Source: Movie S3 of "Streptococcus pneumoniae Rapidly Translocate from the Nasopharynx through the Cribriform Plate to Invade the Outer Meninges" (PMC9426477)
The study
The authors put pneumococci, or inert microspheres, into the noses of mice. They then use bacterial counts, flow cytometry and two-photon microscopy to ask whether and where these reach tissues inside the skull, and how immune cells there respond.

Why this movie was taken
It is part of the work on immune cells in the dorsal meninges. An anaesthetised CD11c-eYFP reporter mouse was imaged alive through its thinned skull 3.5 h after intranasal pneumococci (strain not given in the caption). Yellow is eYFP in cells expressing CD11c, a marker of dendritic cells and macrophages. Blue is presumably second harmonic generation from skull bone and collagen (the caption does not assign colours). Thin coloured lines appear to be software cell tracks, coloured by time from violet/blue (early) to red (late), and are already drawn in the first frame. Single panel; stacks 24 µm deep, excitation 960 nm, 20x objective. The clock runs from 0 to about 27 min over 40 frames (about 42 s apart if evenly spaced). Scale bar 100 µm. No uninfected mouse is shown.

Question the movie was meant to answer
What do the CD11c-positive cells look like, and how do they behave over time, in the dorsal meninges of an infected mouse?

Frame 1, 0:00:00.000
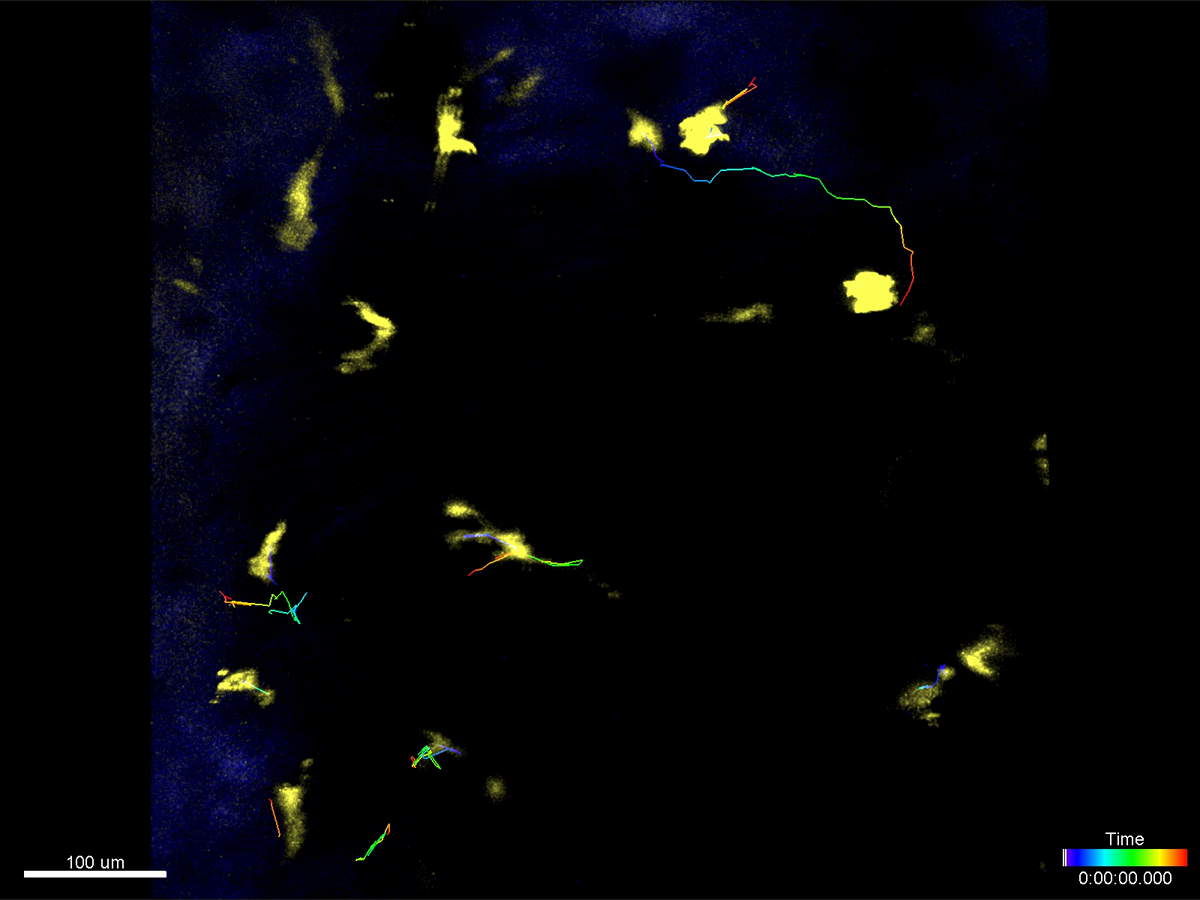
The dorsal meninges, the membranes between skull and brain, are patrolled by resident immune cells, seen here in a living mouse 3.5 h after pneumococci were put in its nose. CD11c-expressing cells, dendritic cells and some macrophages, normally act as sentinels: they extend processes to sample their surroundings, and in other tissues dendritic cells that sense microbes can become migratory and carry antigen to lymph nodes. The movie asks which of these behaviours the cells show here; bacteria are not visible, and without an uninfected mouse any activity cannot be pinned on infection.

At the start the CD11c-eYFP cells form a sparse, mixed population of about twenty, spaced widely enough that most probably survey separate territories. Many are elongated, bent or forked, as expected of sentinels stretched along fibres or vessels, and several lie near the presumed bone or collagen signal along two margins. Two very bright bodies are compact and roughly 35 µm across, large enough to be rounded, activated cells or tight clusters; saturated signal may exaggerate their size.

A single frame shows no movement, but the pre-drawn tracks forecast mixed behaviour: most stay local, while one runs about 250 µm, roughly 10 µm/min, from a dimmer cell to beside a bright body.

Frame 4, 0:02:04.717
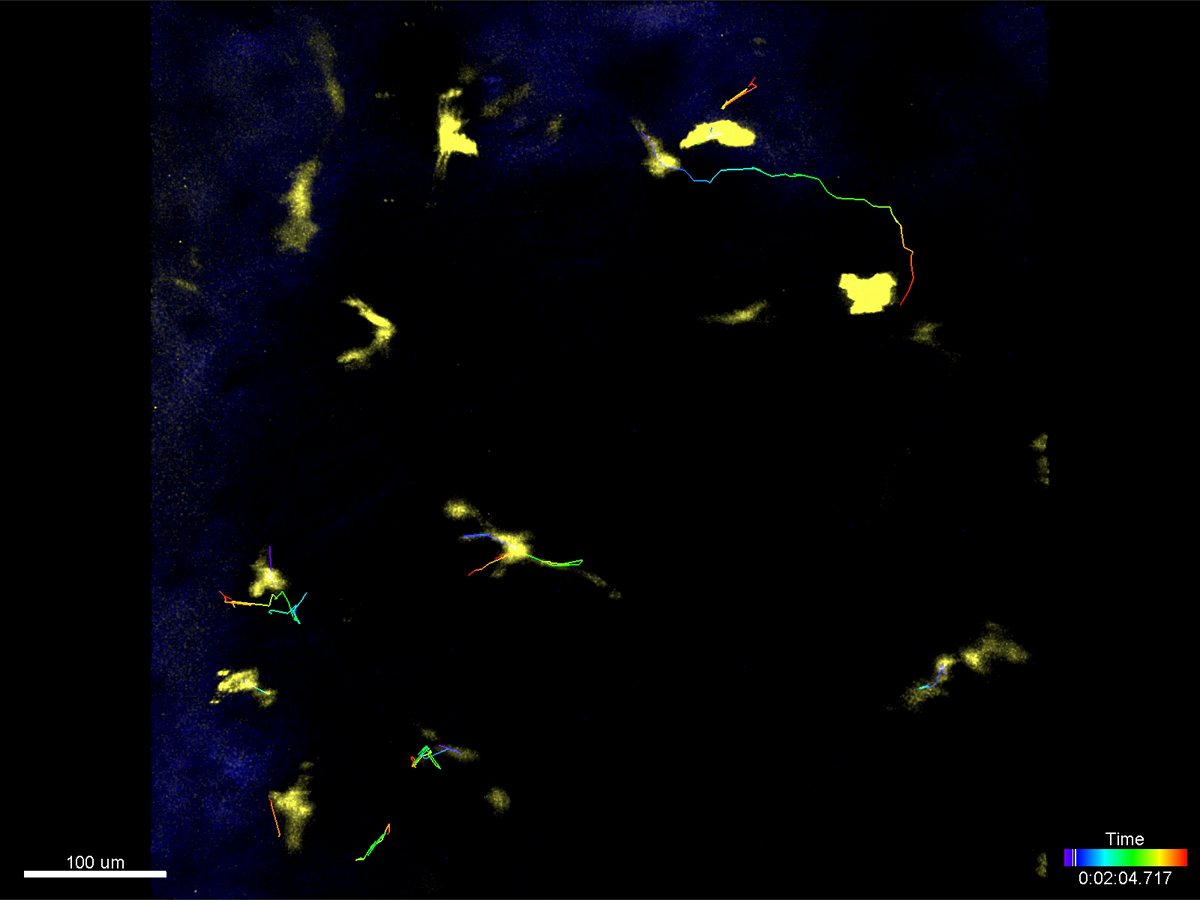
The CD11c-positive cells split into crawlers and stationary cells that reshape in place. The dimmer cell at the start of the long track has set off: its body advances about 25 µm in two minutes (about 12 µm/min) and leaves a thin tail reaching back to where it began. Such front-rear polarity is typical of amoeboid crawling, in which actin probably pushes the front while myosin contraction draws in the rear. Its neighbours hold position, so this is not tissue drift.

Beside it, one very bright body flattens steadily from a compact mass to a lens about 50 µm long, while the other stays put and remodels its lobes. "Rounded" was therefore a passing shape for the first; whether it is one cell or a cluster remains open.

Near the bone margin, an elongated cell draws in its far end and bunches up roughly 15–20 µm along. The bent cell and most other margin cells barely move, consistent with resident sentinels.

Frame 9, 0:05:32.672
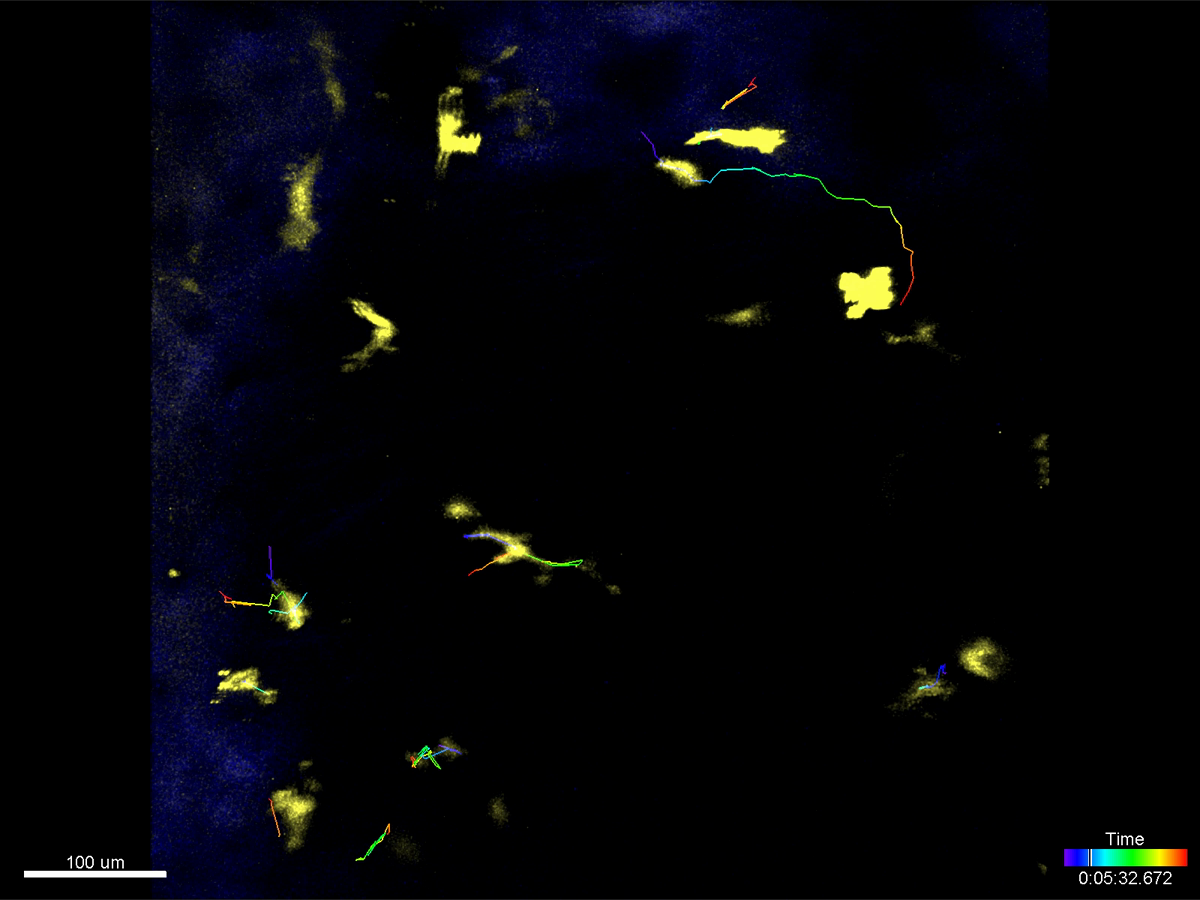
The CD11c-positive cells crawl in bouts rather than steadily. The long-track cell slows to about 5 µm/min: it loses its tail, puts out several blunt protrusions at once, then re-forms one compact oval along its path. This probably reflects competing actin-driven fronts until one wins. A second crawler, the bone-margin cell that had bunched up, stretches and then moves some 25–30 µm, mostly within about a minute and a half, before pausing.

The flattened bright body keeps one end nearly fixed while its other end advances about 20 µm, reaching roughly 70 µm; its lobed counterpart still holds position. A dim cell beside that counterpart extends a process of about 25 µm.

The central branched cell probes in place: its arms change while its body stays, so its tracks probably follow process tips rather than migration.

Away from the margins, the far pair are two separate cells. One had extended a bright, knobbed process that nearly bridged the gap to its neighbour at 2:05. It now withdraws that process and dims, while the neighbour rounds into a crescent. The near-contact was brief, so it looks like probing rather than lasting attachment.

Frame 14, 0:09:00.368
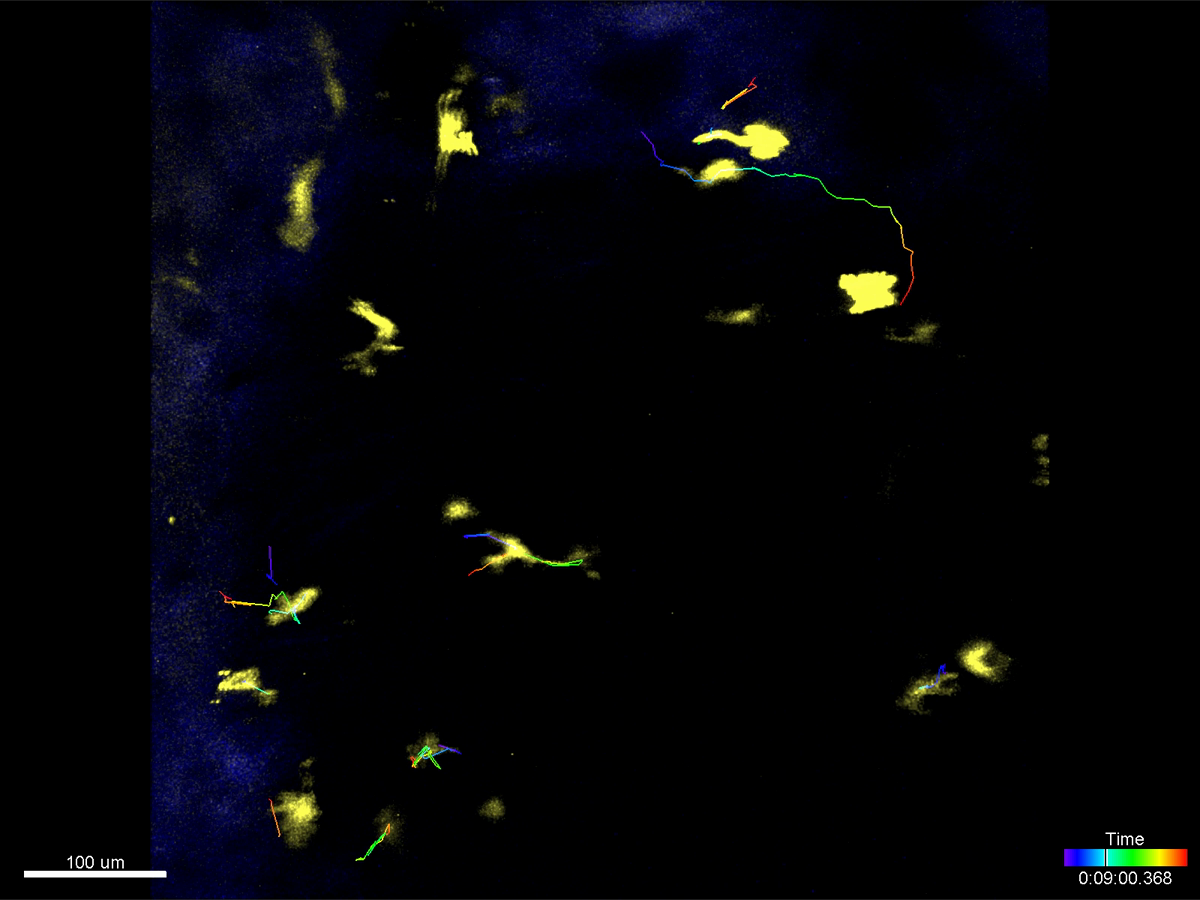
The crawling and reshaping CD11c-positive cells both repolarise, but only the long-track cell travels far. It covers about 27 µm at 7–8 µm/min. It first becomes broad and blunt, with its bulk swinging to one side, then stretches into an oval along its route beside the flattened bright body. Its signal falls to roughly half midway and then recovers, so it probably dips partly out of the imaged depth while it moves.

The flattened body swells toward the crawler, then withdraws the bulge and gathers into a rounded head with a thin tail. It stays about 70 µm long, so its contents are probably being redistributed by cortical contraction. Close passage alone does not show contact or signalling.

The bone-margin crawler stays put but lengthens diagonally, perhaps establishing a new front before another bout. The central branched cell shortens one arm while another grows from the same body, supporting local sampling.

In the far pair, the dimmer cell sends short forks toward its crescent-shaped neighbour, but a gap remains between them.

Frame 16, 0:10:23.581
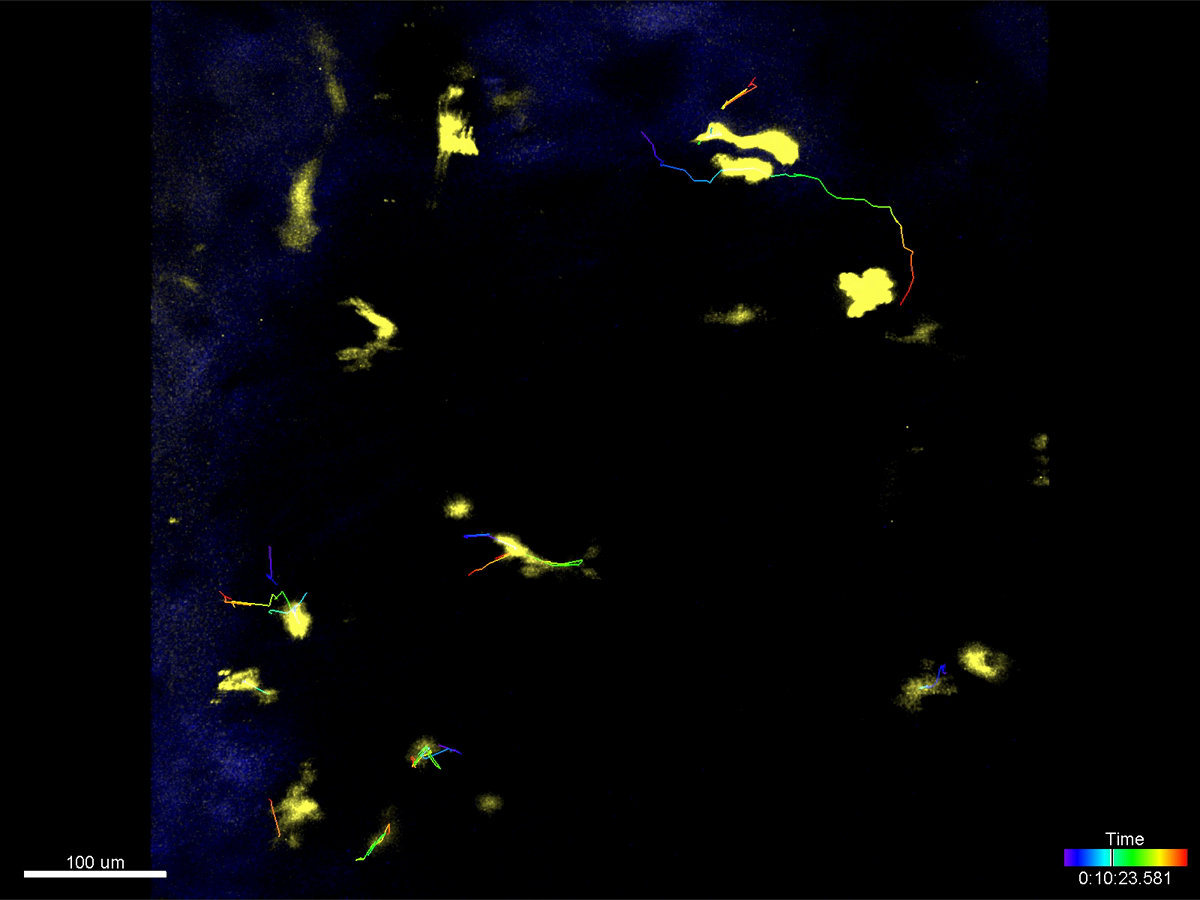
The long-track CD11c-positive cell enters a faster crawling phase, moving about 17 µm at roughly 12 µm/min, about one and a half times its previous pace. Its front advances about 15 µm first; then its dim rear catches up by some 10 µm and the cell gathers into a broader, brighter body. That order fits actin-driven protrusion followed by myosin-driven rear retraction. In other work, dendritic cells moving in confined spaces rely on myosin II contraction (PMC8487646). The brightening is not simple compaction, because the cell's visible area grows by about half as it brightens; more of it has probably come into the imaged depth. New eYFP is unlikely within 83 s.

Beside it, the bright body loses its head-and-tail form: its tail thickens and forms a lobe while the leading end advances only slightly, so it remains anchored and redistributes its contents. A narrow gap still separates most of the two.

The bone-margin crawler broadens, draws in its diagonal extension and rounds up about 10 µm toward the opposite end. That extension was therefore not the new front I suggested, but an abandoned probe or a trailing end.

The central branched cell withdraws one arm as another extends, then partly shortens that one too: sampling within about a minute, with its body in place.

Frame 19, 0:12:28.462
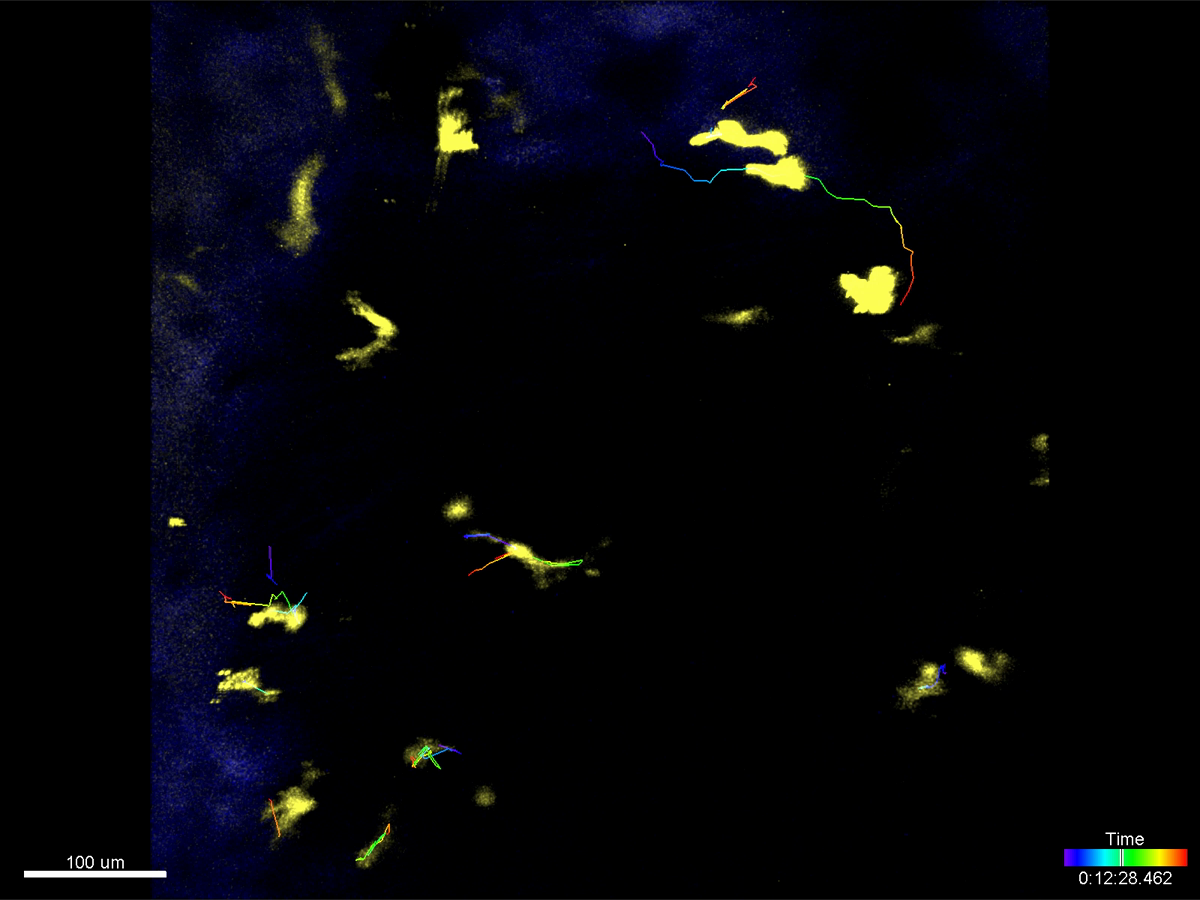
The long-track CD11c-positive cell sustains its fast crawl, covering about 26 µm at 12–13 µm/min, with its front and rear advancing at nearly the same rate. It briefly widens, bulging toward the flattened bright body, then becomes a wedge with a broad front and a narrow rear. This suggests one dominant actin-rich front coupled to steady rear contraction, rather than the competing fronts that probably stalled it earlier.

As it passes, the bright body shifts its bulk the opposite way: the end beside the crawler shrinks back, while its other end thickens. Nothing shows that the crawler causes this. The lobed body keeps changing outline without moving.

The bone-margin crawler repolarises, sending a lobe toward the bone while its opposite end holds, and stretches to about 40 µm. Whether this starts a new bout is still open.

The central branched cell grows a thin arm of about 30 µm within about 40 s, along a path marked by an early track. It may be re-sampling a route it used before, perhaps along a fibre.

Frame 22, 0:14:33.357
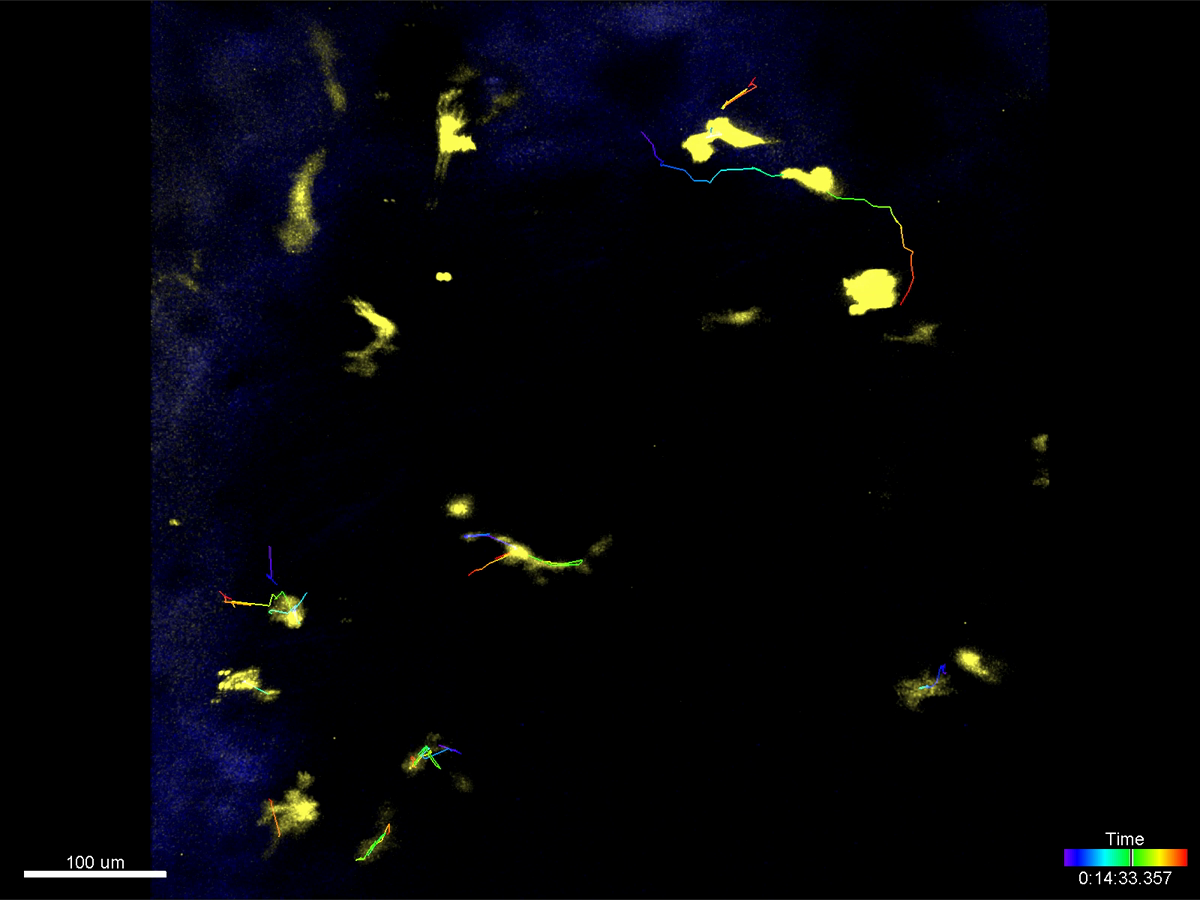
The long-track CD11c-positive cell keeps crawling without stalling. Its front advances about 8 µm every 40 s, roughly 11 µm/min, while its rear lags, catches up and ends as a knob behind a narrow waist. A steady front with an uneven rear fits continuous actin-driven protrusion, with contraction or rear detachment coming in pulses.

The crawler now pulls clear of the flattened bright body, which withdraws its nearer end by about 14 µm and builds a thick lobe at the other. Because this redistribution continues as the gap widens, it probably does not need close contact. The lobed body fills in its cleft without moving, so the lobes are temporary, not proof of several cells.

The bone-margin crawler withdraws its lobe within about 40 s and rounds up, so that repolarisation started no new bout.

A dim, untracked cell glides about 17 µm toward a tracked neighbour, at about 8 µm/min, so crawling is not limited to the two cells I had singled out. The central cell extends one arm farther from a fixed body.

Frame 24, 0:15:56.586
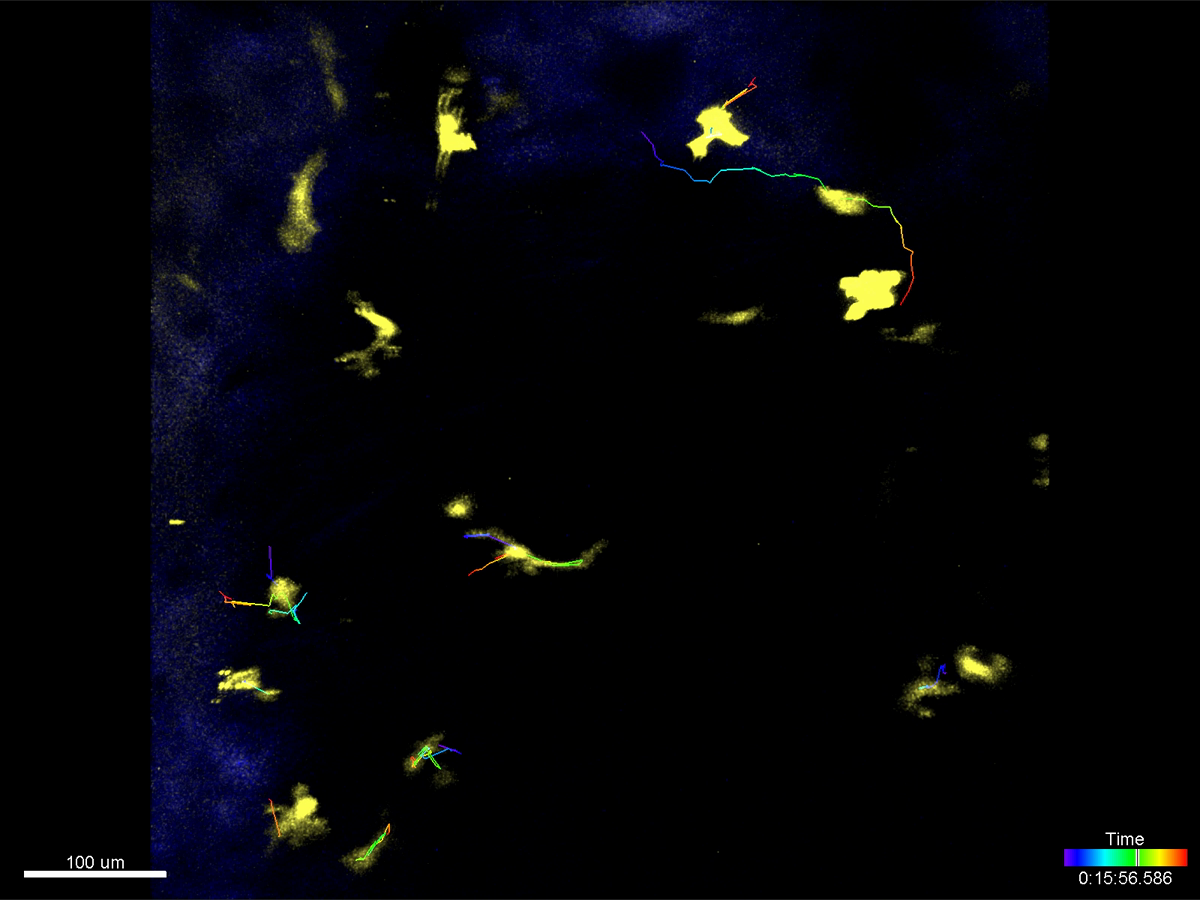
The long-track CD11c-positive cell reaches its fastest pace, covering about 24 µm at roughly 17 µm/min. Its rear leads this time: the narrow waist and knob are pulled in by about 16 µm in 40 s while the front gains about 10 µm, leaving a shorter body; then both ends advance together by about 11 µm. That order fits a stored myosin contraction released as the tail detaches, followed by renewed protrusion. The cell dims without lengthening or spreading, so a change in depth is more likely than thinning.

The flattened bright body extends its nearer end as a taper, then withdraws it by about 20–25 µm within 40 s while bulging elsewhere. It shortens to about 45 µm, so its long form was reversible and has not yet led to travel. The lobed body opens deep clefts and partly refills them in place.

The bone-margin crawler shifts about 14 µm back toward its earlier path in two similar steps, so its rounding up was a pause between moves. The dim, untracked cell keeps gliding, by about 13 µm, and closes on its tracked neighbour without yet clearly touching it. At the far pair, the dimmer cell grows a short process while its crescent-shaped partner bends further.

